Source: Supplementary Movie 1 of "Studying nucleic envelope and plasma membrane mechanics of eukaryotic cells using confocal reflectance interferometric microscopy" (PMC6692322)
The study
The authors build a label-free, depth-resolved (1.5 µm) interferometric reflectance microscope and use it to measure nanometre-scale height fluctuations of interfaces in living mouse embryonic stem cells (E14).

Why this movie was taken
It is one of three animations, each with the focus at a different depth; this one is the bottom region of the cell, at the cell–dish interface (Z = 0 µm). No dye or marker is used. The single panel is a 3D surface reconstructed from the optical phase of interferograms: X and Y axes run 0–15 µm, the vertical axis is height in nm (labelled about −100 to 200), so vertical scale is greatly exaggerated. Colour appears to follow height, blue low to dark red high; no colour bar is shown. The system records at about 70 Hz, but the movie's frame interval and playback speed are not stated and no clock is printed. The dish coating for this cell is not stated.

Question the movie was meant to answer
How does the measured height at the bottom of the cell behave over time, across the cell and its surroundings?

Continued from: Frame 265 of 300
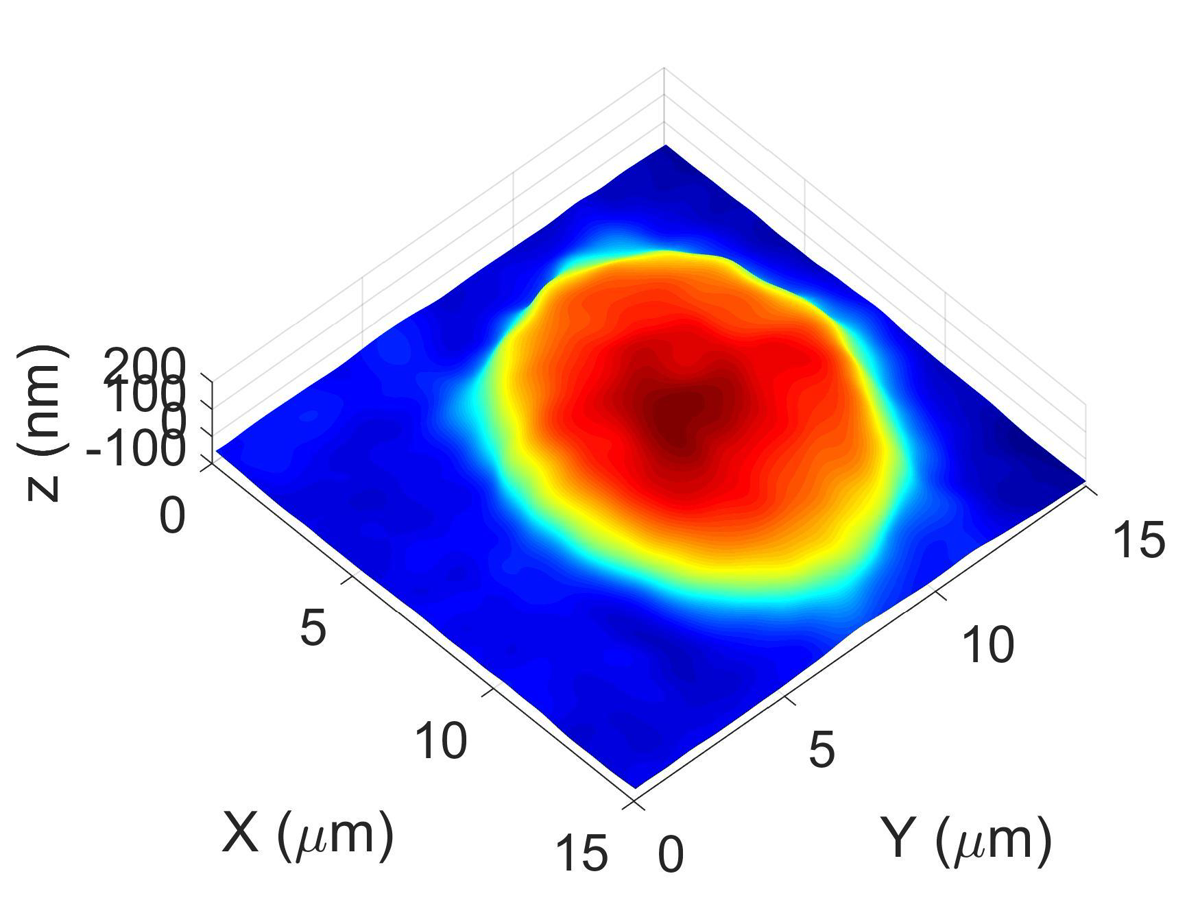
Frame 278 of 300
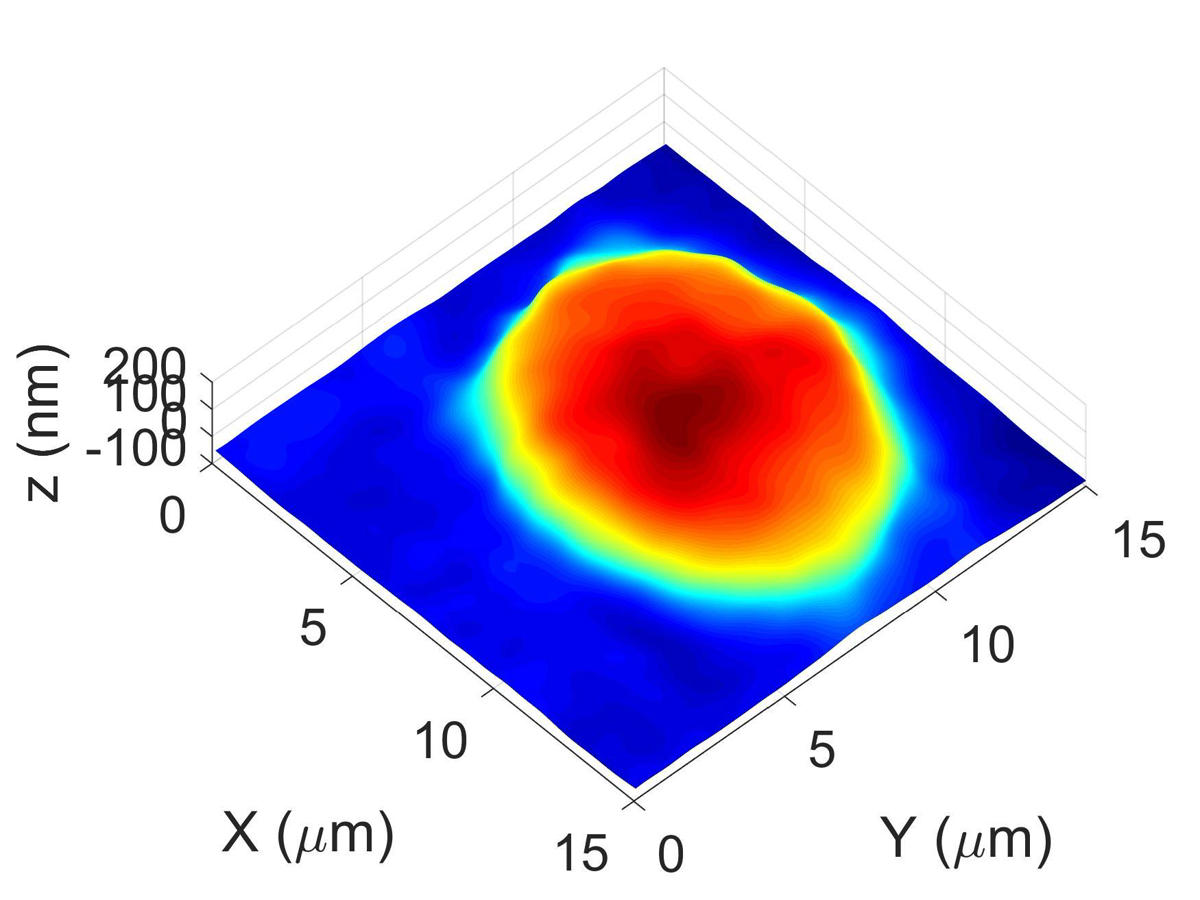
The cell's base keeps its form over these 13 frames, about 0.2 s if the movie runs at 70 Hz, while the measured height of the whole field begins to change. Cell and bare dish sink slightly together and then rise by about 2 nm. Because they move as one, this is a shared drift, probably of the optical path or of the dish, and not the base lifting off. The margin, its flares and the lobed peak do not change relative to the dish, and the body of the cell has kept its form for about 4 s at that rate.

Even so, a quiet record does not prove a quiet membrane. Under an attached cell, light from the rigid dish surface and from the membrane probably mixes within the 1.5 µm section. The dish usually reflects more strongly, and its share would dilute the phase change a flickering membrane produces. The cell's large relief suggests that the dish does not swamp its signal entirely, but this movie cannot show how much membrane motion is hidden.

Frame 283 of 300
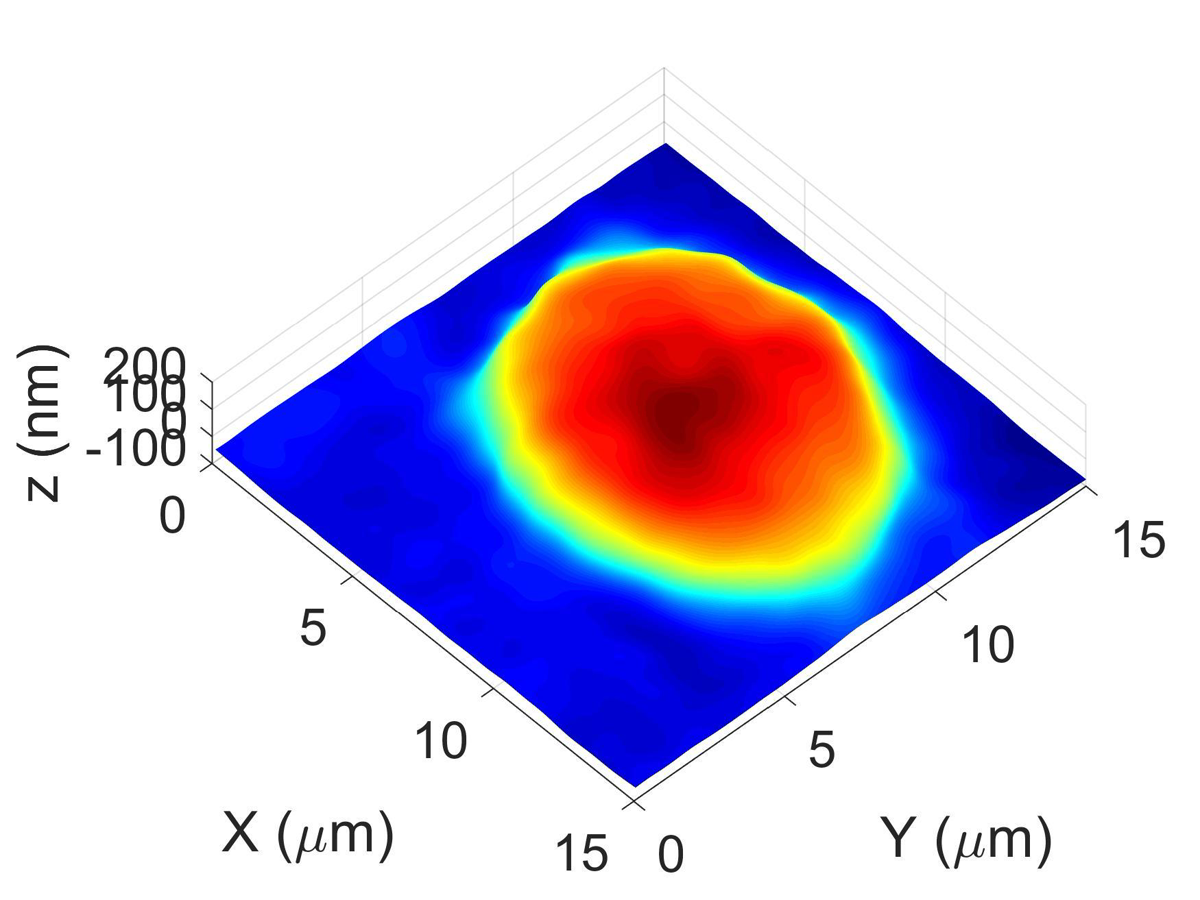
The measured height of the whole field rises by about 4 nm in these five frames, about 0.07 s if the movie runs at 70 Hz, the quickest change in height so far. The bare dish rises as much as the cell, so the membrane is not leaving the dish; a shift in the optical path, or movement of the dish, probably explains it. Within that shared rise the margin, the low flares and the lobed peak keep their form. Nothing suggests blebbing or detachment, and the interval is too short to test cortical remodelling. A height record taken only from the cell would mistake this rise for membrane motion.

The unchanged lobes still do not separate a standing membrane–dish gap from contents just above the membrane, and more time at this one depth probably will not. Depth might: a gap should lose its influence as the focal section rises clear of the base, whereas the nucleus would leave its own reflecting envelope in a higher section. Even that test would be imperfect, because light reflected from higher up still passes through the base and carries some of its phase.

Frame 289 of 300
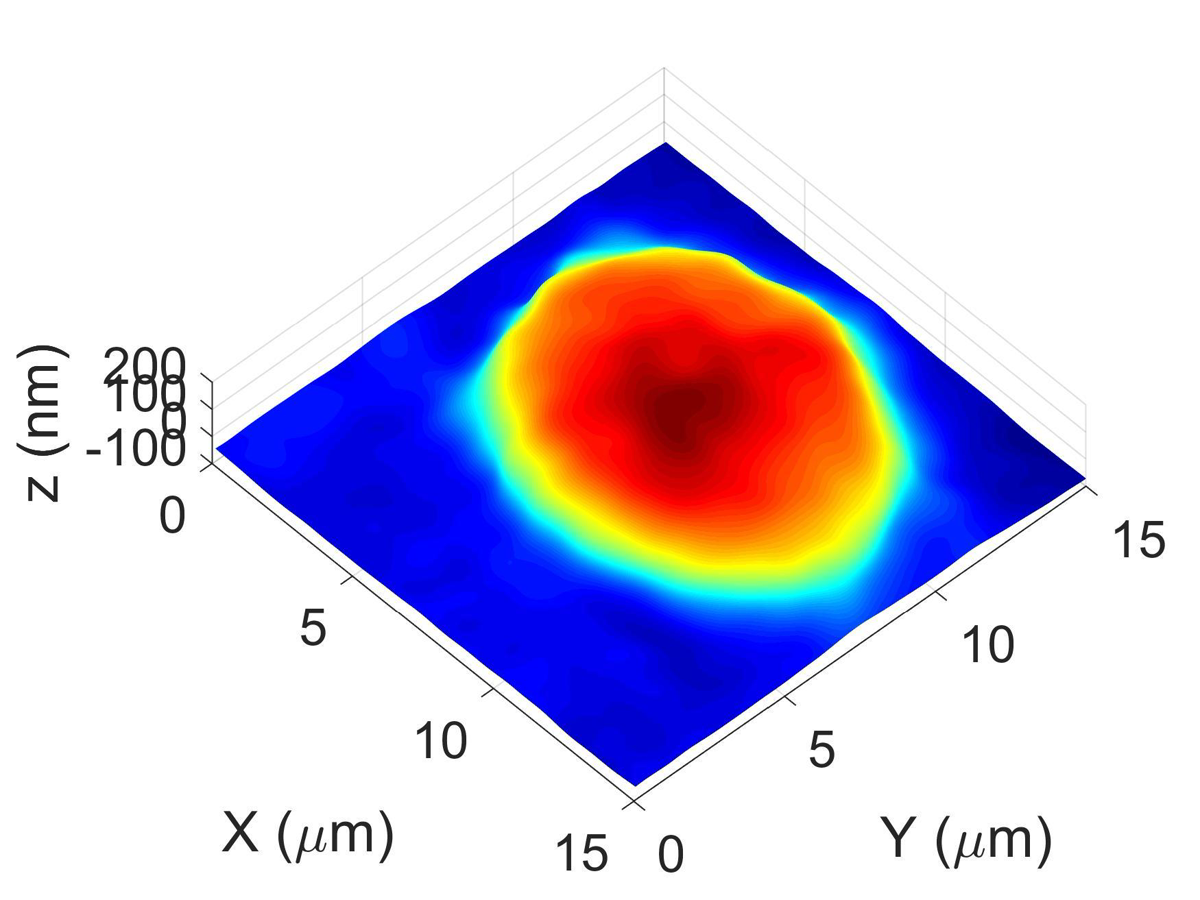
The shared rise continues over these six frames, about 0.09 s if the movie runs at 70 Hz, lifting cell and bare dish together by a further 3 nm or so and then levelling off. The cell's form relative to the dish stays the same: its margin and flares hold, and the lobed peak varies only as much as it does between neighbouring frames. There is again no sign of blebbing or detachment.

The standing shape itself limits the gap explanation. A rounded cell resting on its lowest point should curve away from the dish toward its margin, widening the gap there, yet the measured height falls from the centre outward. If the relief is mainly a gap, the base would have to be vaulted and held closer to the dish around its rim, perhaps by peripheral adhesions. If it is mainly optical, thicker or denser contents near the centre would suffice. The movie marks no adhesions, so both remain possible.

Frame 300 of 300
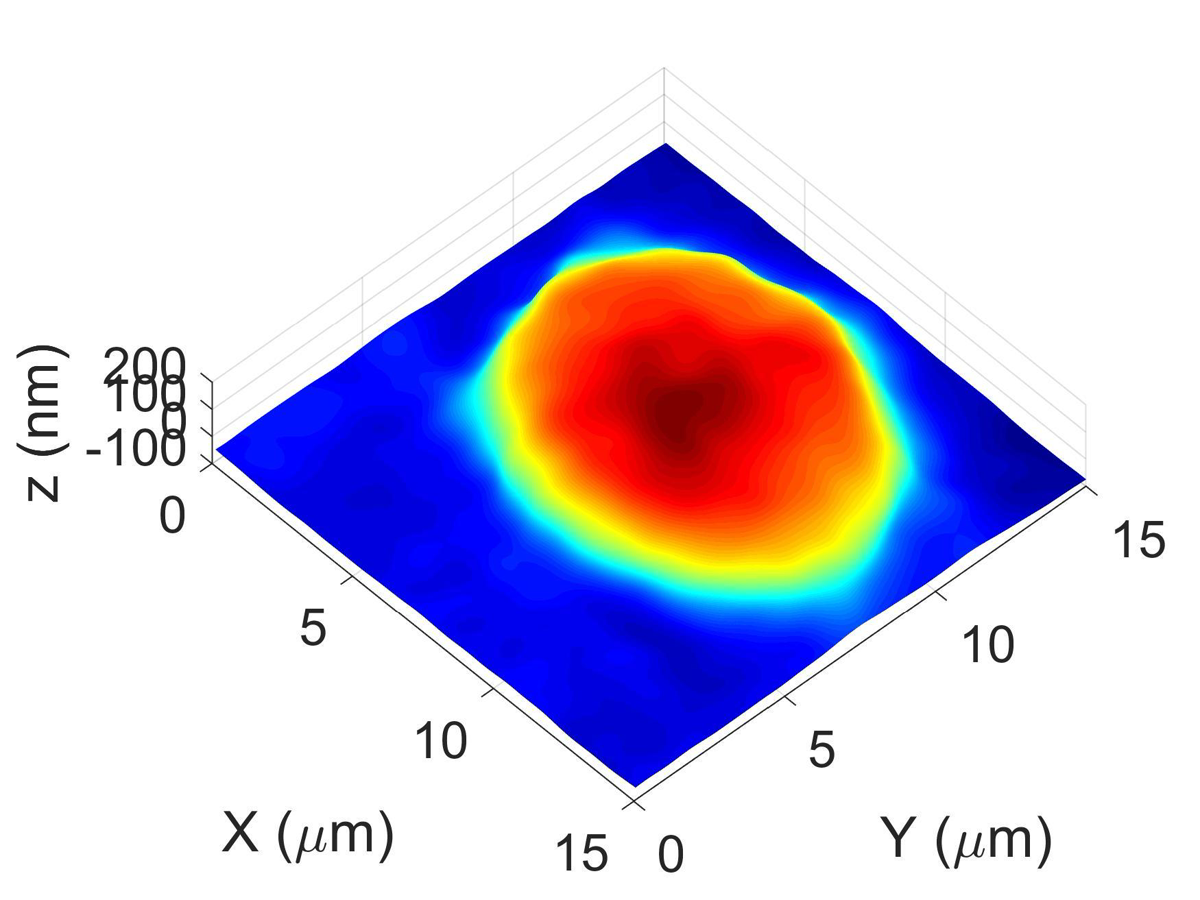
The cell's base keeps its form over these last 11 frames, about 0.2 s if the movie runs at 70 Hz, while cell and dish together sink back by about 3 nm from the recent rise.

Over the whole movie, about 4.3 s at that rate, the shared height of cell and dish wanders by about 11 nm, but the cell keeps its large standing relief with no visible blebbing, detachment or movement of its thick edge relative to the dish. Once this shared motion and a sideways drift of a few tens of nanometres are set aside, the displayed height varies by only about half a nanometre over the cell's base, and just as much over bare dish. The base therefore shows no flicker of its own that this display can resolve. Adhesion, cortical tension and drag in the cleft below would probably quiet it this way, but light from the rigid dish could also hide membrane motion. The upper membrane faces medium and has no dish to hold it, so it might flicker more. Comparing fluctuations at the two surfaces, with optical noise measured separately at each, would help test whether attachment quiets the base.

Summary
A mouse embryonic stem cell rests on the dish, its basal membrane backed by an actin cortex. In living cells generally, thermal forces and ATP-driven cortical activity make this membrane flicker by nanometres, while adhesion, tension, membrane stiffness and fluid drag in the cleft below restrain or slow it. At frame 1 the cell has a compact, slightly elongated footprint of about 9 by 11.5 µm, a steep margin with low flares, and a lobed central peak roughly 250 nm above the dish in phase-derived height. These keep their form and relative positions through frames 87, 138, 265 and 300, about 4.3 s if the movie plays at the 70 Hz recording rate. What does move is the whole field: cell and bare dish sink together by about 6 nm between frames 1 and 53, wander by a few nanometres, rise together by about 10 nm between frames 271 and 289, and then sink by about 3 nm. Because the dish takes part equally, this is a shared drift, probably of the optical path or the dish, and not membrane motion. The thick cell body shows no blebbing, detachment or edge movement. Attachment and cortical tension probably help keep the base quiet, but light from the rigid dish could hide membrane motion, and slow remodelling or thin protrusions could go unseen.

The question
The height at the base behaves as a fixed relief riding on a drift shared by the whole field. The pattern is highest in the cell's centre, falls steeply at its margin and is low over the dish. The shared drift spans about 11 nm in height, with a few tens of nanometres sideways. After it is set aside, the displayed height varies by about half a nanometre, equally over the cell and over bare dish, so the base shows no resolvable fluctuation beyond its surroundings. Large or sustained changes of the base relative to the dish are excluded over the recorded span, whose true duration is unstated. The half-nanometre figure comes from a display drawn in steps of about 4 nm and is an average over many points; the original phase data would be needed for a true flicker amplitude. The companion movies at the nuclear envelope and the plasma membrane visibly change their relief from moment to moment, so such changes can be displayed when they occur. The shared drift also means that a cell height read without subtracting the dish would be misleading.

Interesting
First, the central peak is lobed and persistent, and the lobes keep their place relative to the cell's margin. It could reflect the underside of the nucleus, crowded organelles or a vaulted membrane–dish gap. I am fairly confident the lobes belong to the cell, but not which structure makes them. DNA and membrane dyes, a series of focal depths and an independent measurement of the gap could tell these apart.

Second, the cell stays compact, with low flares at fixed sites along its margin. The flares could be anchored membrane extensions at adhesion sites, or optical blur at the rounded edge; confidence is low. Imaging labelled actin and paxillin by TIRF, and recording for minutes, would test this.

Third, a shallow trough in the dish relief persists just outside the cell and drifts sideways in step with it by tens of nanometres, so it is probably not a background fixed in the camera. It could be a feature of the dish surface, adsorbed or cell-deposited material, or an optical halo around the cell. Imaging the same spot after removing the cell, then staining for laminin and fibronectin, would help decide.

